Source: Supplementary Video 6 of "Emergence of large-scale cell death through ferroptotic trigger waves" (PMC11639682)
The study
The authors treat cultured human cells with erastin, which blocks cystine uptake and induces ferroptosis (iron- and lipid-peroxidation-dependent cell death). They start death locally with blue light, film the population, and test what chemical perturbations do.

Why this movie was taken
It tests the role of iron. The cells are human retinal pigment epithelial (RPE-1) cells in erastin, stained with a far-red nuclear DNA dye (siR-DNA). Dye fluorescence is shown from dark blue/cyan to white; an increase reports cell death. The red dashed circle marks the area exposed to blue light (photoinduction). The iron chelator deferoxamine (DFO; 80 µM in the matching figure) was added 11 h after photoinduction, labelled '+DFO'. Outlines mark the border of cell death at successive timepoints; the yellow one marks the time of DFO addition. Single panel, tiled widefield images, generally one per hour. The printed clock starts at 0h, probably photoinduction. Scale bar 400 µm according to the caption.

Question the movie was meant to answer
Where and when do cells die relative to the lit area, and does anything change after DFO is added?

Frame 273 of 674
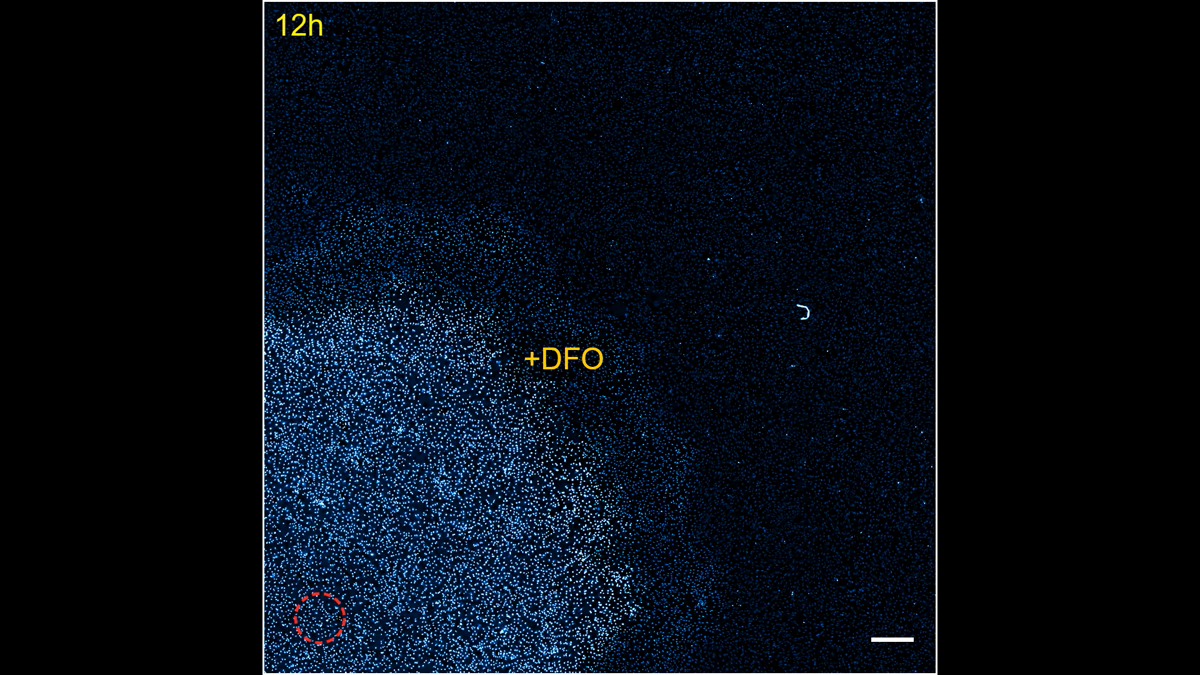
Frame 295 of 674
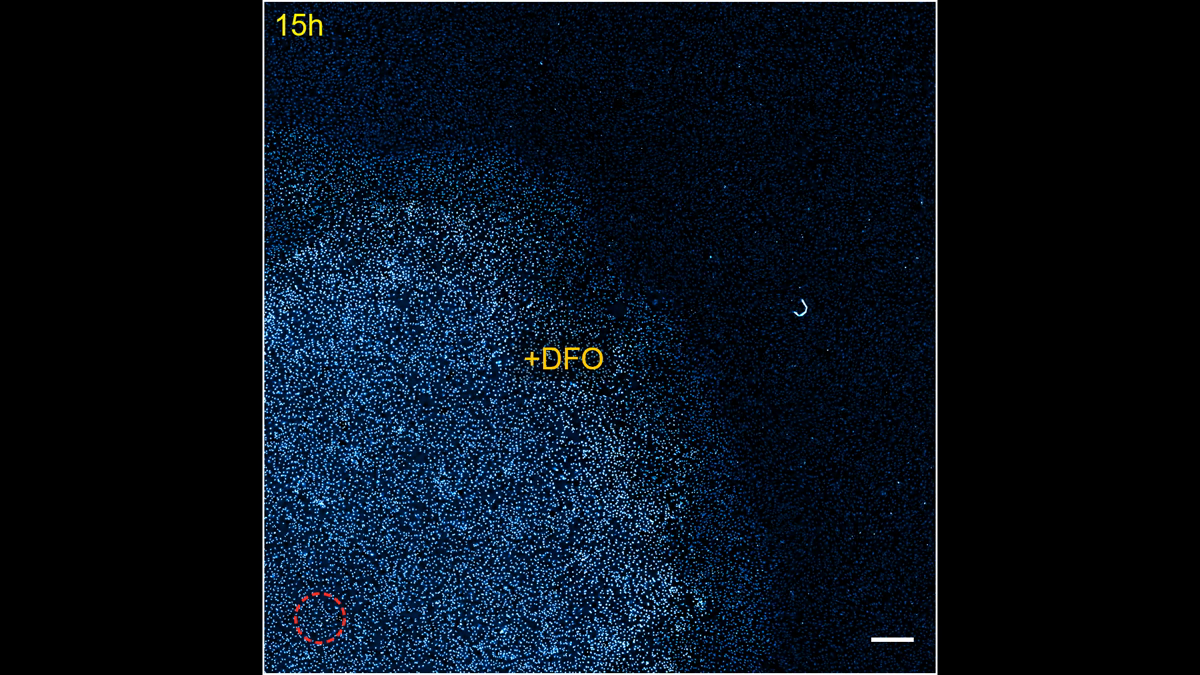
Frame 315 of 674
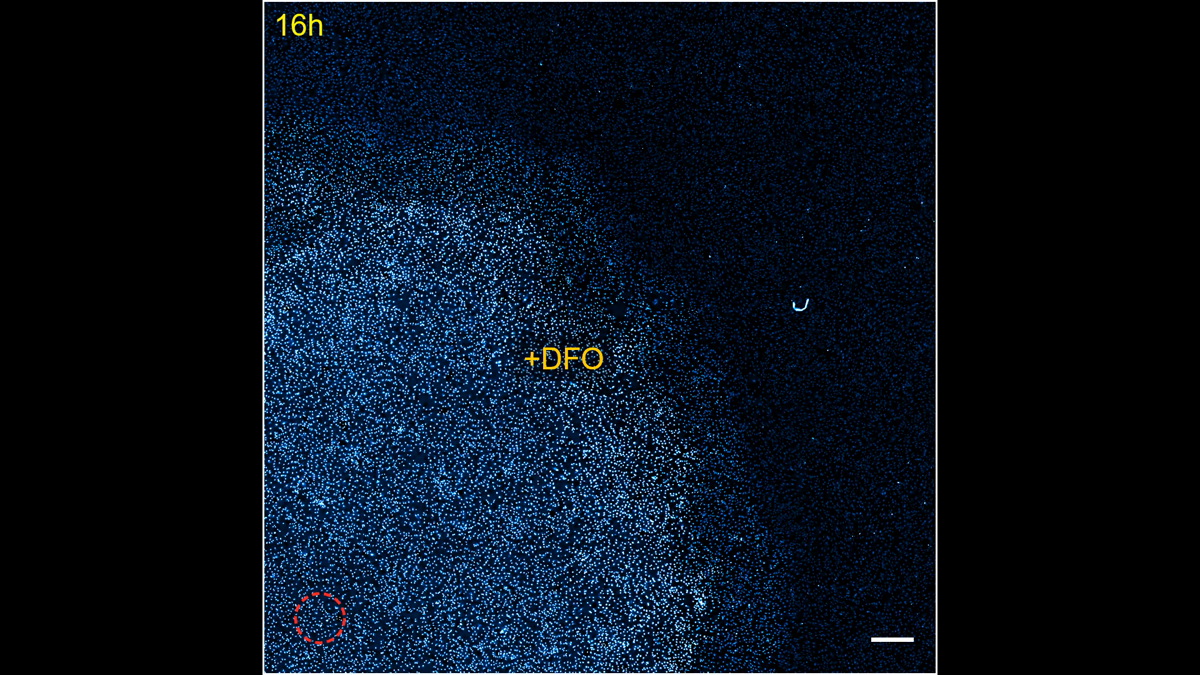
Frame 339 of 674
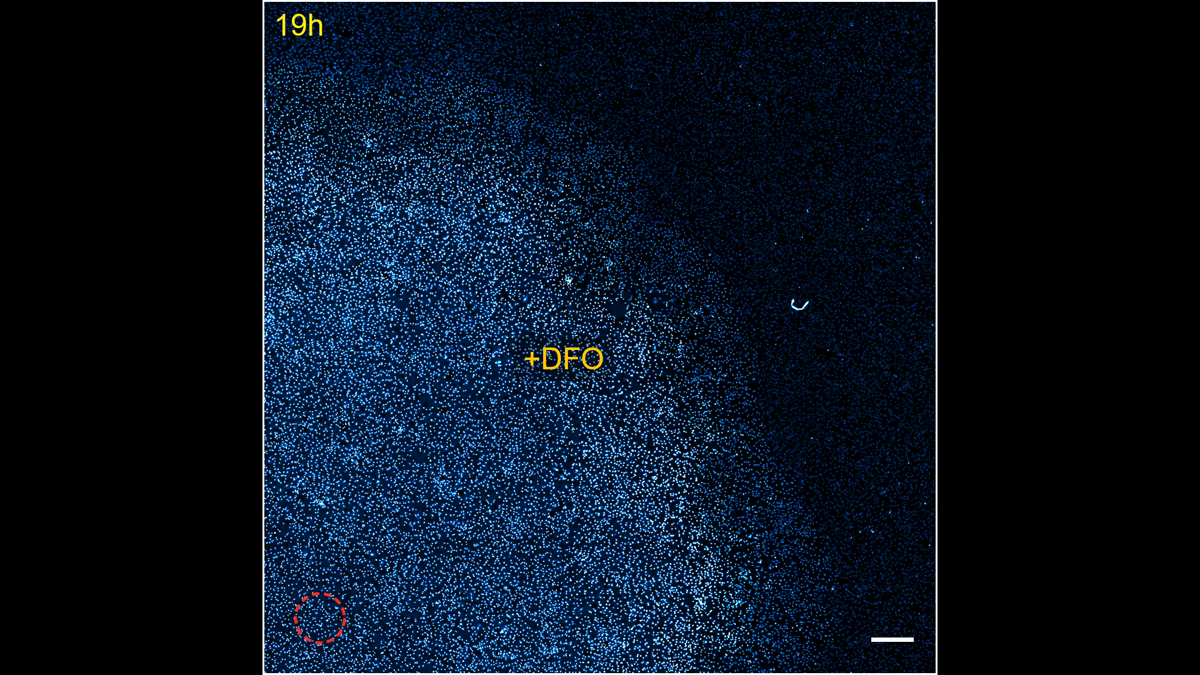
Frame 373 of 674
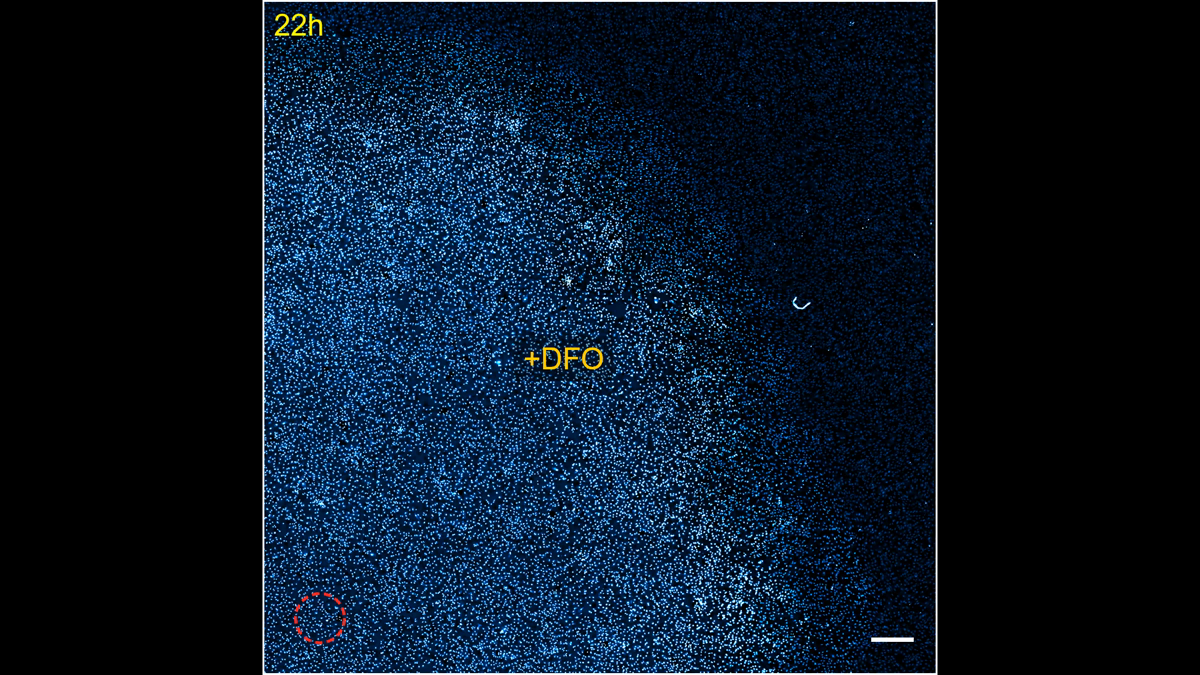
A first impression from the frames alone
The smooth wave becomes rough and stop-and-go after DFO. Seen: outlines before the yellow one are nested, smooth and evenly spaced; later ones crowd into bundles separated by gaps, bulge and tangle, and patches of a few hundred microns turn bright over about 1-2 h after hours of waiting. Inference: the system moves from a continuous regime to one near propagation failure, where local differences between cells decide the timing. Established: excitable media often show pinned, irregular fronts when excitability approaches threshold. The change in roughness may be a more sensitive sign of weakened coupling than speed.

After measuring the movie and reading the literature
Slowed ferroptosis front advances more unevenly
In the one filmed cell sheet given an iron chelator, the spreading wave of cell death slowed to under half its speed, its different stretches then advanced more unequally and its edge later became about 1.6 times rougher, much less than the tangled outlines drawn on the movie suggest.

First, what is missing: there is one DFO sheet, no vehicle addition, no filmed dose series and no readable untreated sheet beyond about 4 mm. What is seen can be stated; the cause cannot.

A ferroptosis wave in erastin-treated RPE-1 cells runs outward as smooth nested fronts; after deferoxamine the drawn outlines crowd, bulge and cross. The first reader took this as spread near failure. I rebuilt the front without the outlines, timing the half-rise of local dye signal. This recovers the published slowing, 5.6 to about 2.2 um/min (paper 5.28 to 2.33).

Much of the tangle follows from slowing. Before DFO the front moved 319 um per hour with a spread of 100 um; at 16-24 h it moved 122 um with a spread of 98 um. Hourly lines must then overlap. Constant motion with 90 um jitter predicts a CV of 0.67 against 0.80 observed, and as many near-still hours as seen, which speaks against pinning.

A remainder is measured. Crossing-time CV over 320 um doubles from 0.22 to 0.48; untreated 0.22. From 22 h roughness reaches about 114 um, 1.6-fold (1.3 to 2.3 by method). At 18-22 h it is unchanged in the main setting but up 1.2 to 1.5-fold in others, so it is not shown to be more sensitive than speed. With an absolute threshold, late values overlap the untreated movie. Directions equal within 0.35 mm at 11 h differ by 1 mm at 20 h.

The cause is inferred: fixed regional differences may weigh more when excitability falls. The weakest propagating erastin dose is rougher at 1 of 2 radii compared, and Fig. 4d shows such a ring beside a circular simulation, with no roughness measure. Against it, adding iron speeds the wave yet doubles roughness and raises crossing CV from 0.20 to 0.31. The late rise may reflect distance or age, and uneven delivery could split the sectors.

The paper draws the irregular outlines (Fig. 3c) but, in what I read, reports only speed. Chelator block of spread (PMC11947162) and heterogeneous propagation elsewhere (PMC6907856, abstract) are known. New is only the measured unevenness in this sheet.

Verdict: partly real, smaller than drawn, a new case of a known kind. The test is untreated, vehicle and graded DFO sheets at matched radius, imaged every 10-15 min with resolved nuclei.

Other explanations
1. Outline drawing alone (top 1% of intensity, dilated, mean filtered). For: absolute-threshold roughness overlaps control. Against: half-rise timing, normalised per pixel, still doubles crossing-time CV. Alone about 15%.
2. Uneven DFO delivery. For: sectors at equal radius at 11 h split within hours; smooth low-speed lateral band, then recovery. Against: differences last about 15 h. As contributor to the large-scale split, and hence to part of the crossing-time CV, about 35%.
3. Distance or age (up to 46 h, low serum). For: main rise is late and beyond 4.5-5 mm; post-FC roughening is also far out. Against: crossing-time CV had doubled by 13-24 h. About 30% for the late roughness.
4. Any medium addition. For: FC also roughens the front. No vehicle control, so not excluded; about 25% as contributor.
5. Cell density. Correlations with speed weak (-0.13 to +0.12), but nuclei barely resolved and the two maps printed identical means, so inconclusive.
6. Tile seams or frame-wide jumps. Slow band at 440 px is not on an equal 5x5 seam (401, 534 px); synchronous variance after DFO 4-11%. Under 10%.

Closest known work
PMC11639682 (opened, source; nearest): same sheet; irregular outlines drawn, only speed measured. 
PMC11947162 (opened): spread between touching HeLa cells is abolished by 100 uM DFO without changing intrinsic sensitivity; same chelator, short range, no front geometry. 
PMC13503882 (opened, 2026 perspective): chelator slowing and heterogeneous modes of death; no front roughness in passages retrieved. 
PMC6907856 (abstract only): cell-to-cell variability makes signal propagation in B. subtilis biofilms heterogeneous, consistent with percolation. 
PMC11902151 (abstract only): simulated monolayer fronts with propagation failure and variable velocity. 
PMC13441843, PMC5206719 (abstracts only): models of heterogeneous excitability and noisy fronts. 
Left as new after 5 searches: only the measurement that crossing-time variability doubled, in one DFO sheet.

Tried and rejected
Roughness from drawn outlines: overlapping lines cannot be separated, so arrival maps were rebuilt. Video 2 after 14 h: brightness jumps inflate speed and roughness; excluded. Density correlation: unreliable. Video 9 points with broken segmentation (solidity below 0.8) ignored, leaving two radii for 1.25 uM, of which one shows the effect. Roughness as a more sensitive sign than speed: not supported, since at 18-22 h it rose at most 1.5-fold (zero in the main setting) against 2.5-fold slowing. Pinning as excess zero-advance hours: not found. Power-law bursts, Video 8 quantification and a simulated null for crossing times: not done.

